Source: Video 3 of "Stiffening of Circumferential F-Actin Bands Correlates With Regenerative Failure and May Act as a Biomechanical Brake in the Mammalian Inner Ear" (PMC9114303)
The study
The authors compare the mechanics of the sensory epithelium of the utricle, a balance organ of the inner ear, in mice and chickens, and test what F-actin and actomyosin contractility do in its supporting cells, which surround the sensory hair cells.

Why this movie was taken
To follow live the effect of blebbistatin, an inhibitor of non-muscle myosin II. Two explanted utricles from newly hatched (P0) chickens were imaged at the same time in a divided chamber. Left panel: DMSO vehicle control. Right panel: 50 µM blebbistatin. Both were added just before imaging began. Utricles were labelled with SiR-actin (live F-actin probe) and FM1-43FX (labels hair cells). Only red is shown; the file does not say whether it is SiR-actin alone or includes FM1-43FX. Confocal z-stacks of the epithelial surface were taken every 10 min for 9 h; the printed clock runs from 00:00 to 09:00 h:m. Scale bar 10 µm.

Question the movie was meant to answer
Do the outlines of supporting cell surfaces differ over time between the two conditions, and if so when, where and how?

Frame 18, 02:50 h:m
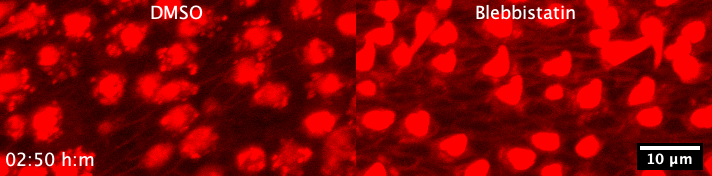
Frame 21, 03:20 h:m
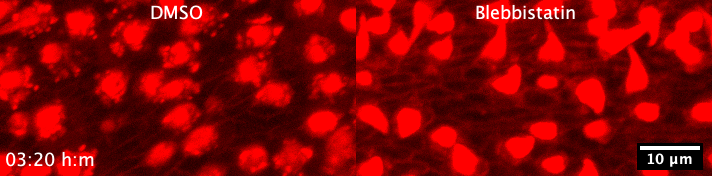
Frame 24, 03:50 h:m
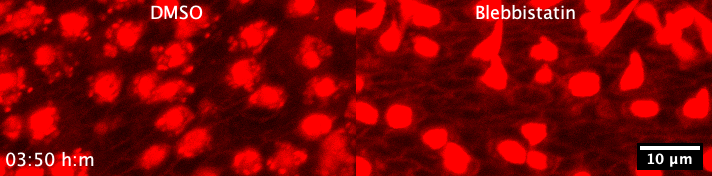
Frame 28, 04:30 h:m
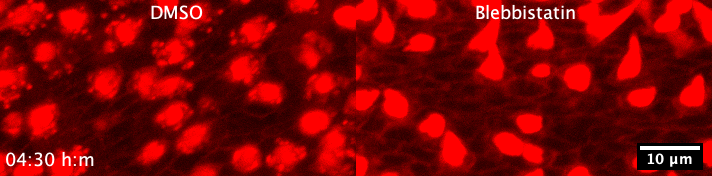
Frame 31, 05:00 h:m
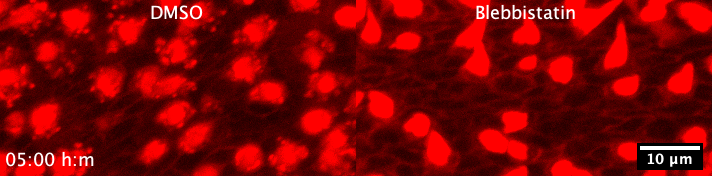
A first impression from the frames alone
The treated sheet spreads in two steps separated by about two hours of near-arrest. From the earlier measurements, treated hair cells separate by about 7% between 02:50 and 03:50, hold until about 06:00, then reach about 17% by 09:00, while control spacing stays within about 2%. Simple loss of tension would predict one smooth relaxation. Inference: a fast yield, perhaps linked to hair cell or bundle changes, may be followed by slower remodelling of junctions and actin belts. The near three-hour lag is also unexplained if the drug acts within minutes. SiR-actin derives from jasplakinolide and may itself stabilise filaments and slow remodelling. Phototoxicity building up with exposure is a rival.

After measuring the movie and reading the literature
Drug-treated ear sheet spreads in two bursts
In one chick balance-organ explant given a myosin blocker, the surface spread in two bursts, at about three hours and again between six and a half and eight hours; the first was nearly simultaneous across the imaged patch, the second came earlier on the right than on the left, and the untreated explant showed neither.

Three tests that this claim needs cannot be run here: more explants, z-stacks to tell spreading from tilt, and drug without light. What follows is one treated utricle against one control; the other movies are aspiration recordings.

Supporting cells in the chick utricle are held long and thin by actomyosin tension. If blebbistatin simply removed it, the surface might relax along one smooth curve. In this explant it did not. Hair cells served as landmarks, and separately the faint supporting cell texture was tracked with every hair cell masked, a method that recovered imposed strains of 1-3%. The treated sheet does not widen for nearly three hours, spreads between 02:50 and 03:40, and spreads again from about 06:20 to 08:00. Burst one is present in 10 of 10 treated tiles and burst two in 9 of 10; control tiles give 1 of 10 for each. The full strict pattern holds in 6 of 10 tiles and 25 of 45 hair cell pairs, and in 0 of 10 and 0 of 120 controls.

Two parts of the first report do not hold. The final spacing gain is about 11%, not 17%. And the interval is not an arrest: of 45 pairs, 15 held, 16 grew and 14 shrank, so the flat average hides movement, including a recoil of about 2% near 06:00.

The bursts differ. The first reaches its half-point at 3.0-3.5 h in all ten tiles. The second does so at 6.5-7.0 h in four of four right-hand tiles and 7.67-8.5 h in four of four left-hand tiles, though hair cell spacing alone does not resolve this. Flat cells visibly open into polygons in the lower right. This fits the paper's statement that expansion begins at about 3 h and seems to spread as a wavefront along the short axis. The second burst may well be that wavefront crossing a small window; this is inference. Fig 5 plots only fixed endpoints, and I found no two-burst course in the passages and figures viewed.

Mechanism is untested. The drug buckles this epithelium into ridges, and a tilting surface could appear to narrow and widen; dips before each burst and shrinkage in x at the right edge point that way. Hair cells change shape and one fades during burst one, but masking them leaves the burst. Drug-with-light damage is uncontrolled. A fair next test is border tracking in z-stacks over wide fields, in several explants, with a photostable inhibitor.

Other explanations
1. Tilt or buckling in projection (contributes: 40%; explains everything: 15-20%). For: ridges about 25 µm apart form by 24 h in blebbistatin; y strain dips before each burst, and one edge bin shrinks in x. Against: burst 1 has x and y components; cells visibly change outline; hair cell edge sharpness stays 17.7-19.8. Not testable without z-stacks.
2. Bundle tilt or hair cell body movement as the sole cause (10%). For: several hair cells become teardrop-shaped and one bright cell fades in frames 18-24. Against: texture with hair cells masked shows burst 1 in 10 of 10 tiles.
3. Blebbistatin phototoxicity, photo-inactivation or precipitation driving the timing (20%). For: 50 µM on a 10-min, 12-h schedule with 488 nm light killed HeLa cells within hours, and the drug precipitates above 10 µM. Against: chick utricles cultured with drug and fixed at 5 h also expand, apparently without time-lapse. DMSO excludes light alone, not drug with light. Untested.
4. SiR-actin prolonging the lag (15%). For: jasplakinolide derivative; fixed 5 h area rises about 20-25% by eye in Fig 5J, against about 10-12% live (inference). Against: reported as minimally disturbing; present in both panels. Untested.
5. Tracking artefact (under 5%). Two methods agree and the imposed-strain control passed; single tiles can fail, as 1 of 10 control tiles did for each burst.

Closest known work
Nearest: PMC9114303 (source; passages and Figs 4-6 opened): same movie, 3 h onset, wavefront, short-axis expansion. Left as new: only the two-burst time course with a mixed interval, and the right-to-left delay of the second burst in this one field.
PMC11001887 (opened, passages): expansion wave in the Drosophila follicle; same in being a travelling spread of cell area, different in being basal, driven by active actomyosin and without a blocker.
PMC8896829 (opened, passages): optogenetic actomyosin inhibition in Drosophila mesoderm; immediate relaxation and bistability, no 3 h lag or second burst.
PMC4886532 (opened, passages): blebbistatin phototoxicity and precipitation; a confound only.
PMC8303455 (opened, passages): SiR-actin in chick embryos, minimal disturbance.
PMC13237412 (title and opening only, not opened): injury remodelling of junctional actin in mouse and chick.

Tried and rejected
- Border counting per unit length: no clear first step and noisy; it does not support burst 1, but it has no passed positive control and DMSO fluctuates as much.
- Local hair cell triangles and regional hair cell spacing: errors as large as the steps.
- All-pixel flow: same two-step form, but mixes hair cells with sheet; replaced by masked flow.
- A second flow setting was tried in a check, which returned nothing; only one setting was completed on the ten tiles, so sensitivity to flow parameters is untested there.
- Defocus as cause: no gross change in edge sharpness; slow tilt not excluded.
- Nine literature searches: none returned a stepwise blebbistatin time course. The search covers titles and abstracts of open papers only.

